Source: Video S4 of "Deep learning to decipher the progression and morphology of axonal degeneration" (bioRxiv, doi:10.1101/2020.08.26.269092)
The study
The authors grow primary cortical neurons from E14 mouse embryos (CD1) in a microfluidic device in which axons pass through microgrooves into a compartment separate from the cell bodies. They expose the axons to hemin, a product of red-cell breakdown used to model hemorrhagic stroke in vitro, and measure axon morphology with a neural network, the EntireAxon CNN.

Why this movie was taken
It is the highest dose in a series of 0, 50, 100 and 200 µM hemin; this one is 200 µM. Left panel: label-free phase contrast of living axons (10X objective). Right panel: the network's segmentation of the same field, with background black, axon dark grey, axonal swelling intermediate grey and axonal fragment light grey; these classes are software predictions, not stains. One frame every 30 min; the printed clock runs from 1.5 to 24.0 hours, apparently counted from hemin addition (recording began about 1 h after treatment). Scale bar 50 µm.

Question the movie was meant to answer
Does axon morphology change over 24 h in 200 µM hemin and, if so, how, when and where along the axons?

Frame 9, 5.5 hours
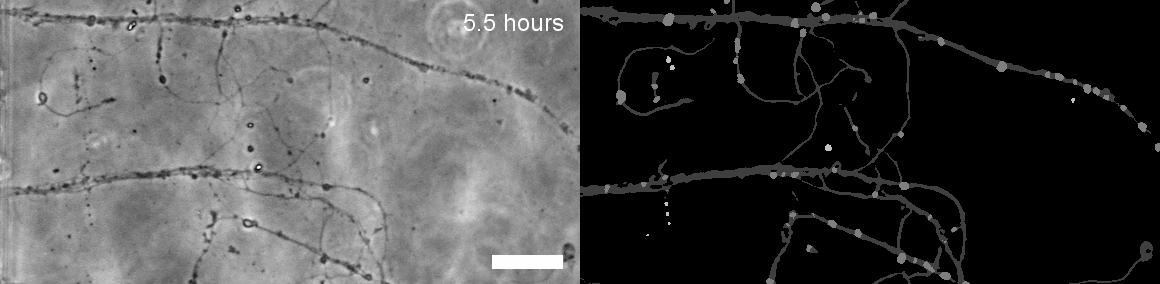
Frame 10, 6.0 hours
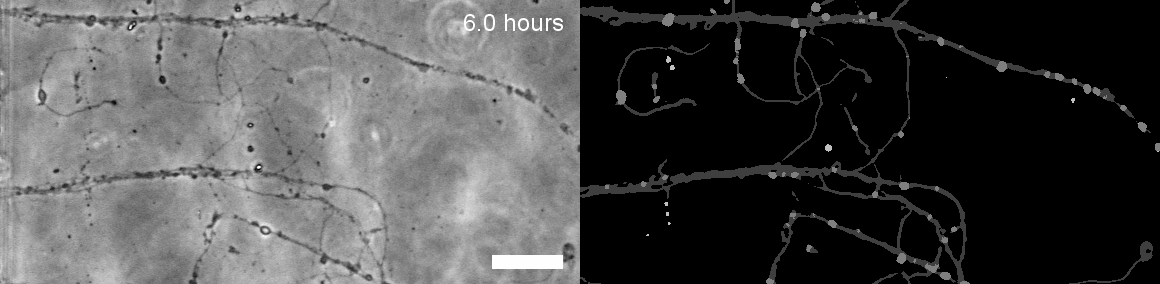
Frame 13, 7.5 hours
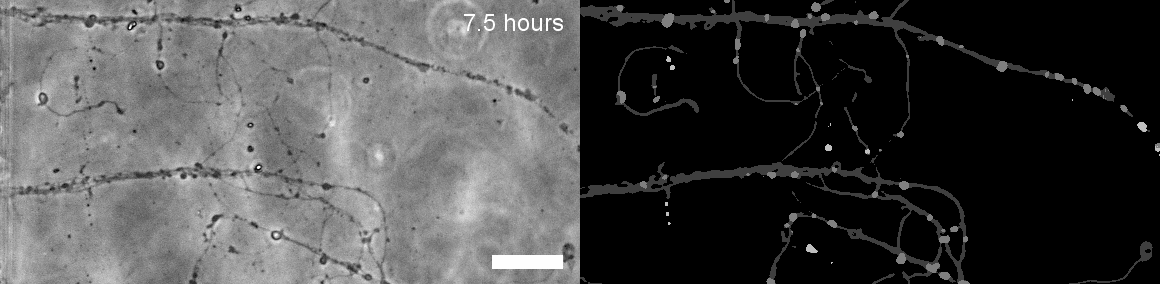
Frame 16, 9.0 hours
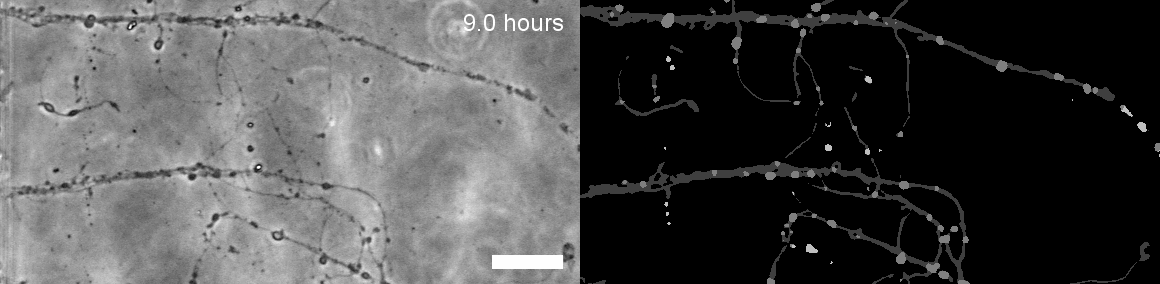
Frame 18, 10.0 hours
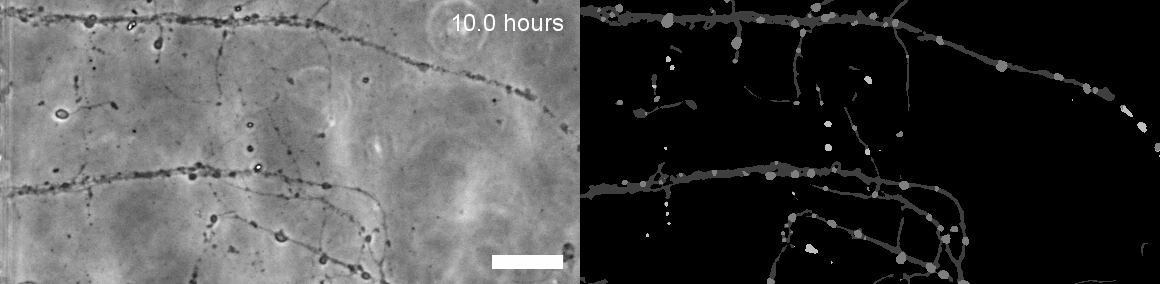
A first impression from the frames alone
The travelling bulb is a boundary between thick, smooth fibre ahead and thin, beaded fibre behind. Seen: before the bulb passes, the fascicle is thick and fairly even. Ahead of the bulb it stays thick and smooth (clearest at 7.0 to 10.0 h), and behind it is abruptly thin and later a row of beads. The bulb passes two beads present since 1.5 h without collecting either, and the second is left tapered. Inference: either one axon of a bundle is being stripped off, gathering its axoplasm and exposing a thinner companion, or the bulb is a moving front that converts an axon from intact to beaded calibre. The calibre step argues against a cargo-like swelling gliding along an otherwise unchanged axon. From memory, unverified, the study discusses moving swellings, so the step, not the motion, is the point of interest.

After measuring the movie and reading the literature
Retracting axon bulb leaves thin beaded fibre behind
In one bundle of nerve fibres treated with a blood-breakdown product, a swollen bulb slides about 63 µm along the bundle and leaves a thinner, later beaded thread behind it, probably because one broken axon is pulling back, although part of the fibre had begun to thin before the bulb arrived.

What is not shown comes first. One bulb was measured. Label-free images cannot tell a companion axon from a leftover thread, the proximal direction is unknown, and the volume balance could not decide. Part of the claim also fails: on the second leg 5 of 6 bins had lost over 30% of their starting darkness before the bulb came.

What is seen is this. A bulb leaves the bend of the lower fascicle at 5.0 h and slides right for about 63 µm, pausing from about 7.5 to 9.5 h at a pre-existing bead. As it passes, darkness across the fibre falls below 0.75 of its previous value in 12 of 15 bead-free bins (median 0.59); 3 show no real step. In 9 of 11 bins that can be tested, the fall exceeds every earlier interval of the same length. The cleanest site drops from about 97 to about 20. The software mask narrows, but raw width barely changes, so "thin" here chiefly means less material. Decay continues afterwards in 6 of 15 bins. The left arm dims without such a passage, and the one usable intact control fibre does not dim.

The origin of the bulb suggests a free end. By 3.5-4.0 h the ring sits at the bend, tied to the left arm by fine strands; then it stretches and departs. It leaves 2 of 2 beads in place and lies slightly off the fascicle line beside the second. By eye, the authors' retraction example, S6, shows a thin thread behind a terminal bulb, S7 has a similar run, and their transport example, S8, shows no lasting step until late decay.

The paper partly covers this. Fig. 4A shows the bulb unmarked. Fig. 8A shows this very field, and the network colours the bend and first stretch as retraction, not transport. That agrees with my reading but weakly, since its retraction precision is 0.419 and recall 0.500. The calibre step itself is not described in the passages read.

I favour retraction of one axon from a small fascicle, on top of general degeneration (about 70%). A conversion front in one continuous axon is not excluded. Retraction bulbs and pieces left behind are cited as known in the published version. What is left is one measured example of a familiar process, of modest interest.

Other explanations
1. Travelling front converting one continuous axon from intact to beaded (about 15%). For: beading follows the bulb, the line behind stays traceable for hours, the fibre ahead thins as if drained. Against: 2 of 2 main beads predate the bulb and stay; the bulb starts near a tapering, strand-like junction. It overlaps with retraction that leaves a continuous thread.
2. Transport swelling as the authors define it, on an unchanged axon (about 8%). For: roughly constant size, stop-and-go motion. Against: lasting loss behind in 12 of 15 bins, no reversal, and Fig. 8A does not colour it as transport.
3. General degeneration with an unrelated bulb (about 6%). For: second-leg pre-thinning, continued decay afterwards, left arm dimming without passage. Against: 9 of 11 testable bins fall more at passage than in any earlier interval; the one usable intact control fibre does not dim (106 to 139).
4. Halo or focus artefact (about 1%): the drop persists after the bulb is tens of px away.

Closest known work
Nearest opened: PMC8534012 (published version of the source; passages read). Same data and classes; it describes retraction as bulb formation at the tip and pullback, and shedding axons as leaving small pieces behind (citing Bishop 2004, Pease and Segal 2014). Left as new: only the same-site measurement of darkness around one bulb and its passage past fixed beads. PMC2217550 (Sema3A axon retraction; opened): no match for trailing, remnant or bulb. PMC5478281 (axon zippering under tension; abstract only): bundled shafts adhere and separate; no retraction bulb. PMC9406316 (axon diameter and mechanics; abstract only): up to 10-fold diameter differences along one axon; no travelling bulb. Thin trailing remnants behind retracting axons are, from memory, well described in culture; the searches did not find those papers, so this is a lead only.

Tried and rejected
Half-maximum width: resolution-limited, little change. Bulb volume against lost fibre volume: halo and overlap with bead 2 inflate frames 12-18; undecided. Behind/ahead comparison within one frame: confounded by different baselines, replaced by same-site before/after. Mask window s=86-96: discarded, the bulb parks beside it. S6 trail intensity: not usable, frames 10 and 14 include the bulb. Of four control lines, two read near background and were dropped; one does not dim and one, the left arm, does. My first version wrongly said Figs 7 and 8 did not concern this event; Fig. 8A shows this field.

